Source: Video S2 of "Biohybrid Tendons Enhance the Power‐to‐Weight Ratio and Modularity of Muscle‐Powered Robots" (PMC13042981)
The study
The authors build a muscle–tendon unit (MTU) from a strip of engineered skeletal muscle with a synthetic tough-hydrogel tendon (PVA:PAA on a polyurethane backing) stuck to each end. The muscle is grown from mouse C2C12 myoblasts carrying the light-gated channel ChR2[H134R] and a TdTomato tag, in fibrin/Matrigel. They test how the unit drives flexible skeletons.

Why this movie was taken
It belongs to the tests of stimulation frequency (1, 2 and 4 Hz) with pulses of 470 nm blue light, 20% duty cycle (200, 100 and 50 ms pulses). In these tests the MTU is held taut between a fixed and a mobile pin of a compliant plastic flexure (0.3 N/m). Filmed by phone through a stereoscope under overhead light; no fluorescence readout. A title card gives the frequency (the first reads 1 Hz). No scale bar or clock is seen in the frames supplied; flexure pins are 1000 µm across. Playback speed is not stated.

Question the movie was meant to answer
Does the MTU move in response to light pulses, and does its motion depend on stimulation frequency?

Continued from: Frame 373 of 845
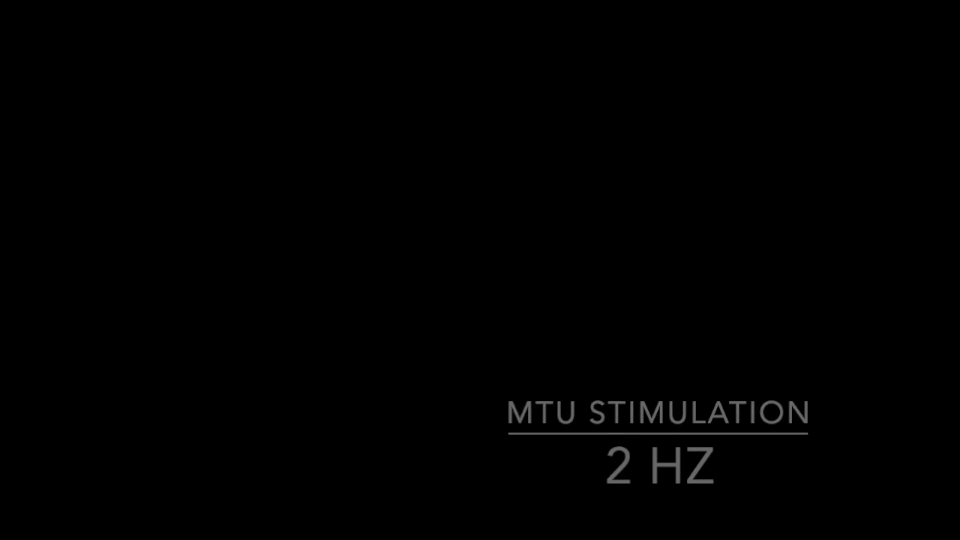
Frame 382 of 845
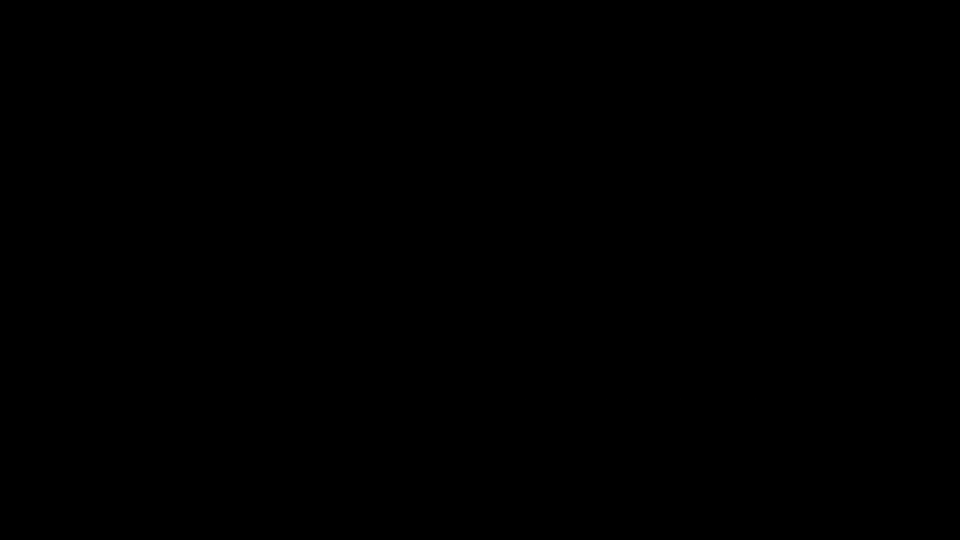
The muscle stays out of view while the 2 Hz title fades to black, so this interval shows nothing about its contraction, its resting length or its recovery. The blank screen is an edit between clips and should not be read as the tissue sitting unlit and relaxed.

What matters next is the unit's starting position. If the pin and tendon junction reappear where they rested between 1 Hz twitches, the myotubes probably carried no lasting tension, and the tendon no lasting slip, into this test. A shifted pin would be harder to read, since changed resting tension, tendon creep or simple reframing could all cause it; its distance from the midspan speck would be the safer comparison. The clip may also open partway through a pulse train, so the first twitch seen need not be the muscle's first at 2 Hz.

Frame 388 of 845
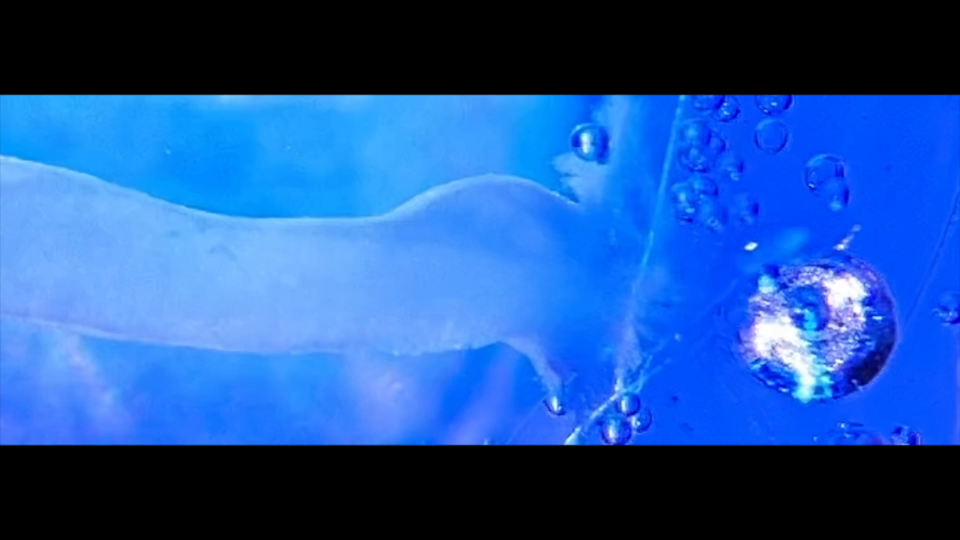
The muscle starts its 2 Hz test at rest and has just received its first visible pulse, so ChR2[H134R] channels should be opening, but no pull has reached the pin. The pin, tendon-junction bubbles and midspan speck hold still through about five dark frames and stay within measurement error as the light arrives. That stillness shows no spontaneous twitch and no leftover recoil, though an earlier, fully relaxed twitch before the clip opened remains possible.

Light onset is caught between neighbouring frames, so if the 1 Hz clock holds, the myotubes have been lit for no more than about 33 ms. The missing movement is then probably normal delay: depolarization, calcium release and cross-bridge attachment must come before force can bend the flexure. It is too early to call the response weak.

The bulge and ragged tendon junction remain intact, with no visible tearing after the 1 Hz test. Small slip or changed resting tension cannot be excluded.

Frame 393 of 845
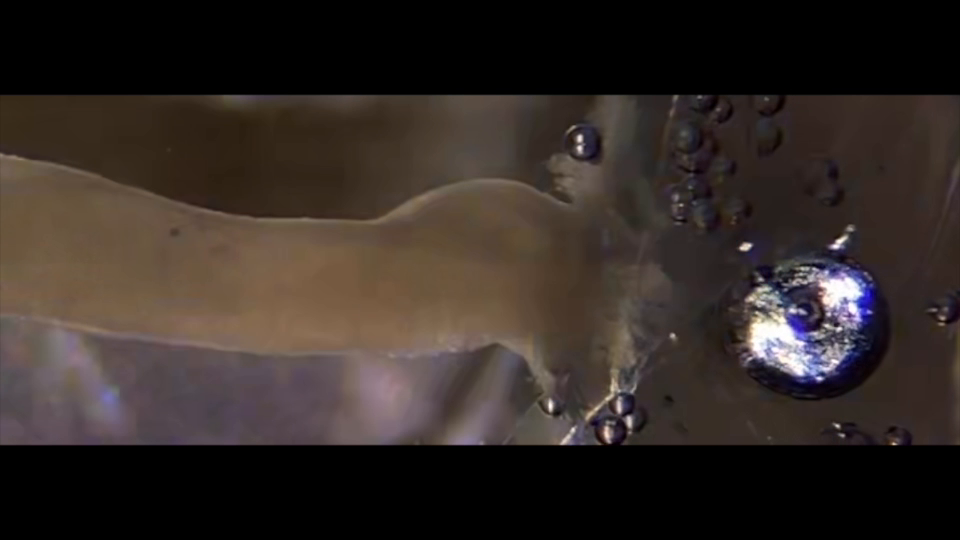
The muscle answers its first visible 2 Hz pulse with a full twitch, and in the current frame it is still contracted although the light is off. The tendon-junction bubbles, the pin and its debris move about 30–35 µm toward the muscle, while the midspan speck slides roughly 6 µm toward the tendon and 10 µm sideways, so the net shortening again lies between midspan and tendon. The missing pull in the last view was therefore normal delay.

About 70% of the travel is present two frames after the last view, as the light fades, and the rest by the first dark frame. No recoil is yet clear. This is consistent with cytosolic calcium and attached cross-bridges sustaining force after ChR2[H134R] begins to close, so the twitch peaks about as its trigger ends or just after.

At the 1 Hz clock, illumination lasts roughly 100 ms, half the earlier pulse, yet travel is at least similar. Briefer drive thus costs no obvious shortening here; whether relaxation fits the shorter gap is still open.

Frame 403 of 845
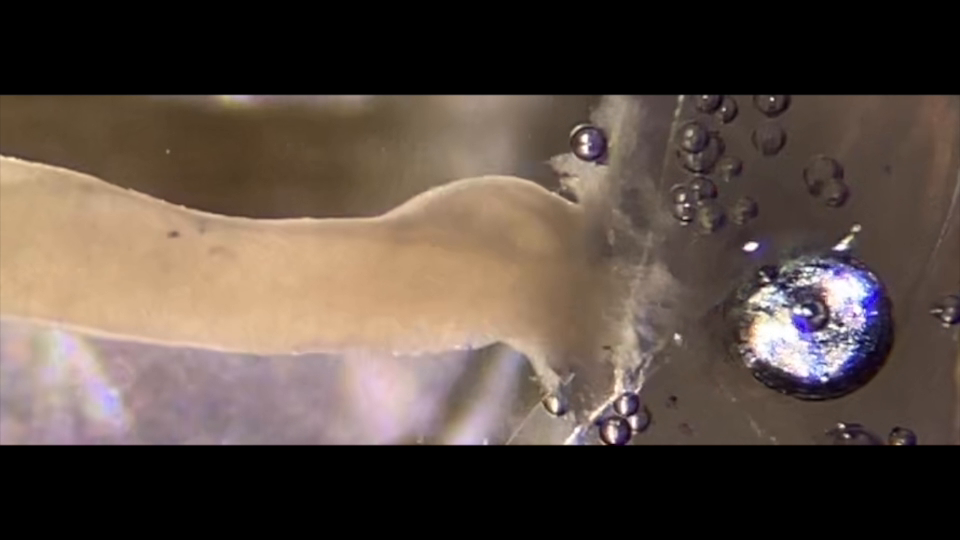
The muscle relaxes almost fully from its first visible 2 Hz twitch before another pulse appears, so the shorter cycle leaves no clear lasting pull here. The pin, its debris and the tendon-junction bubbles move about 30 µm away from the muscle, undoing nearly all of the shortening, while the midspan speck slides back a few micrometres and loses its sideways shift. About half the recovery is present two frames after the contracted view and three-quarters by four, roughly 130 ms at the 1 Hz clock. The last several micrometres trail off more slowly until the current frame, ending within about 2 µm of rest, with no spontaneous twitch.

The fast phase suggests that SERCA lowers calcium and cross-bridges detach quickly enough for the bent flexure to re-stretch the tissue well within the 400 ms gap. The slow tail may be the last cross-bridges letting go, or viscous drag in tissue and hydrogel as the recoil force fades. A 200 ms gap, as at 4 Hz, would probably allow most of this return but cut into the tail.

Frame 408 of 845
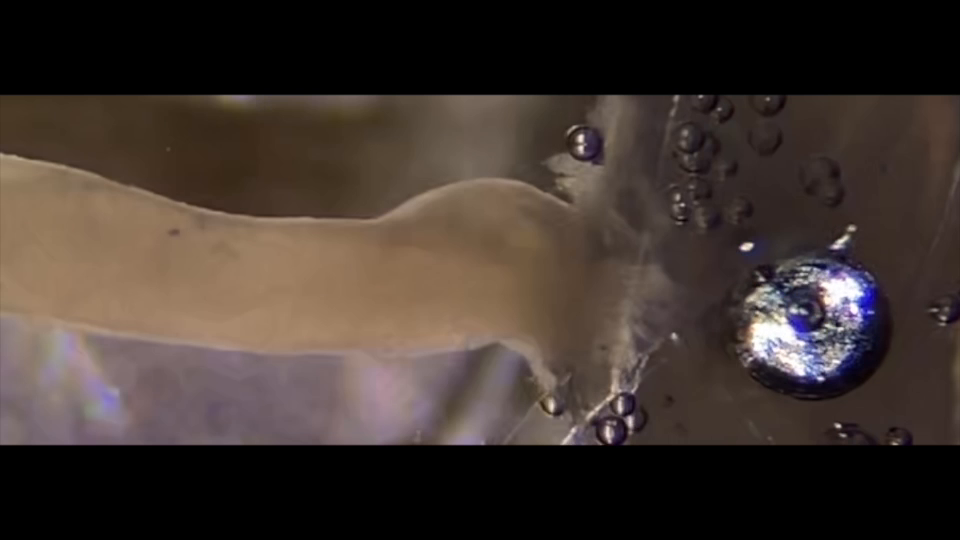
The muscle twitches again to the second visible 2 Hz pulse, so the myotubes were ready to be re-excited after the shorter rest. As the light appears, the pin and tendon-junction bubbles are still at rest within error. They then move about 25–30 µm toward the muscle while the light is still on, as the midspan speck slips a few micrometres toward the tendon and about 10 µm sideways. Travel close to the first 2 Hz twitch suggests that ChR2[H134R] recovered enough to drive the membrane and that enough calcium was available for release, without obvious loss or build-up of force.

Light-on now recurs after about 15–16 frames, half the 1 Hz period, which supports one twitch per pulse at 2 Hz. In the first dark frame the muscle is still shortened, but the pin has slipped back perhaps 5 µm. That hints that relaxation starts almost as the light ends, though pulse glare could produce so small a shift. Complete recovery from this twitch is not yet shown.

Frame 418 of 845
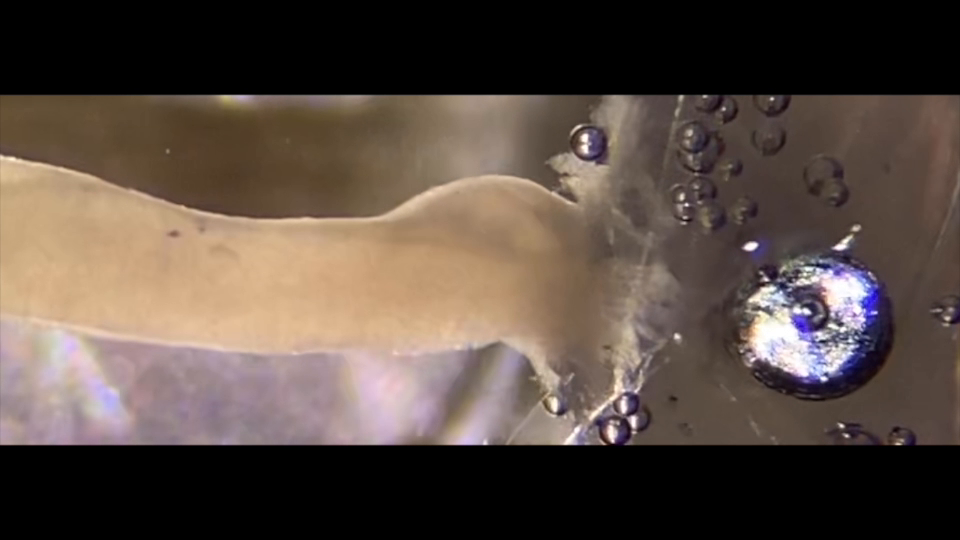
The muscle completes relaxation from its second visible 2 Hz twitch, again before the next pulse appears, so two successive cycles show no clear build-up of pull. The pin, its debris and the tendon-junction bubbles move together about 20–25 µm away from the muscle, while the midspan speck returns from its small sideways and lengthwise shift. Nearly half this recovery is present after two frames and more than four-fifths after four, about 130 ms at the 1 Hz clock; the last few micrometres follow over the next few frames, with no spontaneous twitch.

This is about the same pace as the recoil after the first 2 Hz twitch, so nothing here suggests that calcium clearance is slowing from pulse to pulse. At 2 Hz, SERCA uptake and cross-bridge detachment probably finish well enough for the flexure to restore length. With the tail still running past 130 ms, the margin at 4 Hz looks narrow: a 200 ms gap should allow most of the return, but a little pull could be left when the next pulse arrives.

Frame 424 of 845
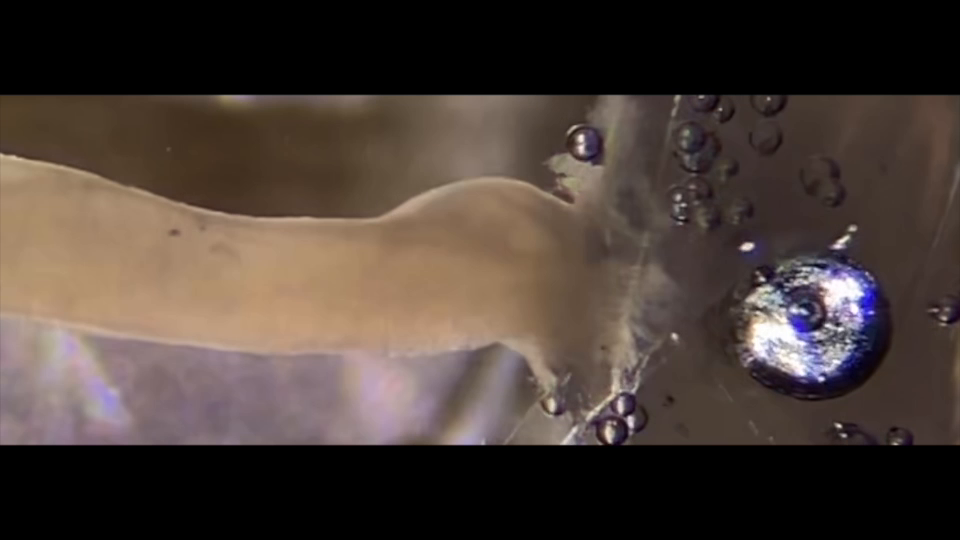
The muscle twitches to a third visible 2 Hz pulse and is already relaxing. The pin and tendon-junction bubbles show no pull as light appears, but while the light is still on they move about 15–20 µm toward the muscle. In the first dark view they reach about 33 µm, then give back roughly 15 µm by the current one, while the midspan speck keeps to a few micrometres of travel toward the tendon and about 10 µm sideways.

This view catches the muscle part-way through its rise: at the 1 Hz clock, about half the pull is present roughly 65–130 ms after light onset, and the peak falls at about light-off or just after. Depolarization, calcium release and early cross-bridge force all fit in that time. A 50 ms pulse at 4 Hz might therefore end before most of the pull appears, leaving calcium already released to carry the twitch on in the dark.

Both late views are unlit, so recoil clearly starts soon after the light ends. Cross-bridge detachment is probably overtaking attachment as SERCA lowers calcium. Three similar pulls show no obvious fatigue.

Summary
Blue light opens ChR2[H134R], which should depolarize the myotubes and trigger calcium release and cross-bridge force. The tendon passes that force to the visible pin, almost certainly the mobile one: in a companion movie of what looks like the same unit this pin moves and the far pin stays put. At 1 Hz (frames 121–261), the muscle gave five twitches, each moving pin and tendon junction together about 30 µm. The pull peaked roughly 100–130 ms after light onset, then sagged while the light was still on. After light-off it recoiled mostly within 0.1–0.2 s, with a few micrometres trailing, probably as SERCA cleared calcium, cross-bridges detached and the flexure re-stretched the tissue. These times assume the 1 Hz label sets the clock, about 33 ms per frame. At 2 Hz (frames 388–424), three pulses gave three twitches of about 28–33 µm. The first two recovered to within about 2 µm of rest by frames 403 and 418; the third was relaxing at 424. There was no spontaneous twitch, obvious fatigue or tendon slip.

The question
The MTU clearly moves in response to light: it is at rest at frame 388 as light arrives, pulled in at 393 and nearly recovered by 403, and 1 Hz twitches repeat at 165, 194, 224 and 253. Twitch rate follows stimulation frequency, one per pulse, about every 30 frames at 1 Hz and 15 at 2 Hz. Travel shows no clear dependence between 1 and 2 Hz. The 4 Hz clip later in the file (659–845) shows separate twitches about every 7.5 frames with a swing near 30 µm, but the pin returns only to within roughly 8 µm of rest between pulses, so the baseline rises slightly without fusing. The pin holds still for over a second of unlit time before that train starts. Pulse length changed with frequency, and there was no ChR2-free control.

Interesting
First, shortening is uneven. While the pin moves about 30 µm, the midspan speck slides only a few micrometres toward the tendon and swings about 10 µm sideways, and the bulge beside the tendon travels almost as far as the pin (193, 253, 393). Most shortening therefore lies between the speck and the bulge. The rest may be stiffer, less lit or less aligned. The pattern is fairly certain, the cause unknown. Tracking markers along the whole strip under uniform and local light would test it.

Second, the muscle does not hold its pull through a 200 ms pulse: it loses about 15% between lit frames (129 to 131) and about a third by the first dark one. Mouse soleus with ChR2 also gives only a transient contraction under continuous light (PMC4475236). A membrane held depolarized, or channel desensitization, could cause it. I am fairly sure of the sag, less of the mechanism. Calcium imaging while varying pulse length, with and without sodium-channel block, would test it.

Third, halving the pulse did not visibly reduce travel (159 versus 393). Activation may saturate early, as in soleus, where pulses beyond 50 ms at high light intensity add no twitch force (PMC4475236), or the flexure may limit shortening. I am moderately sure. Varying pulse length at fixed frequency, with isometric force recording, would separate these.

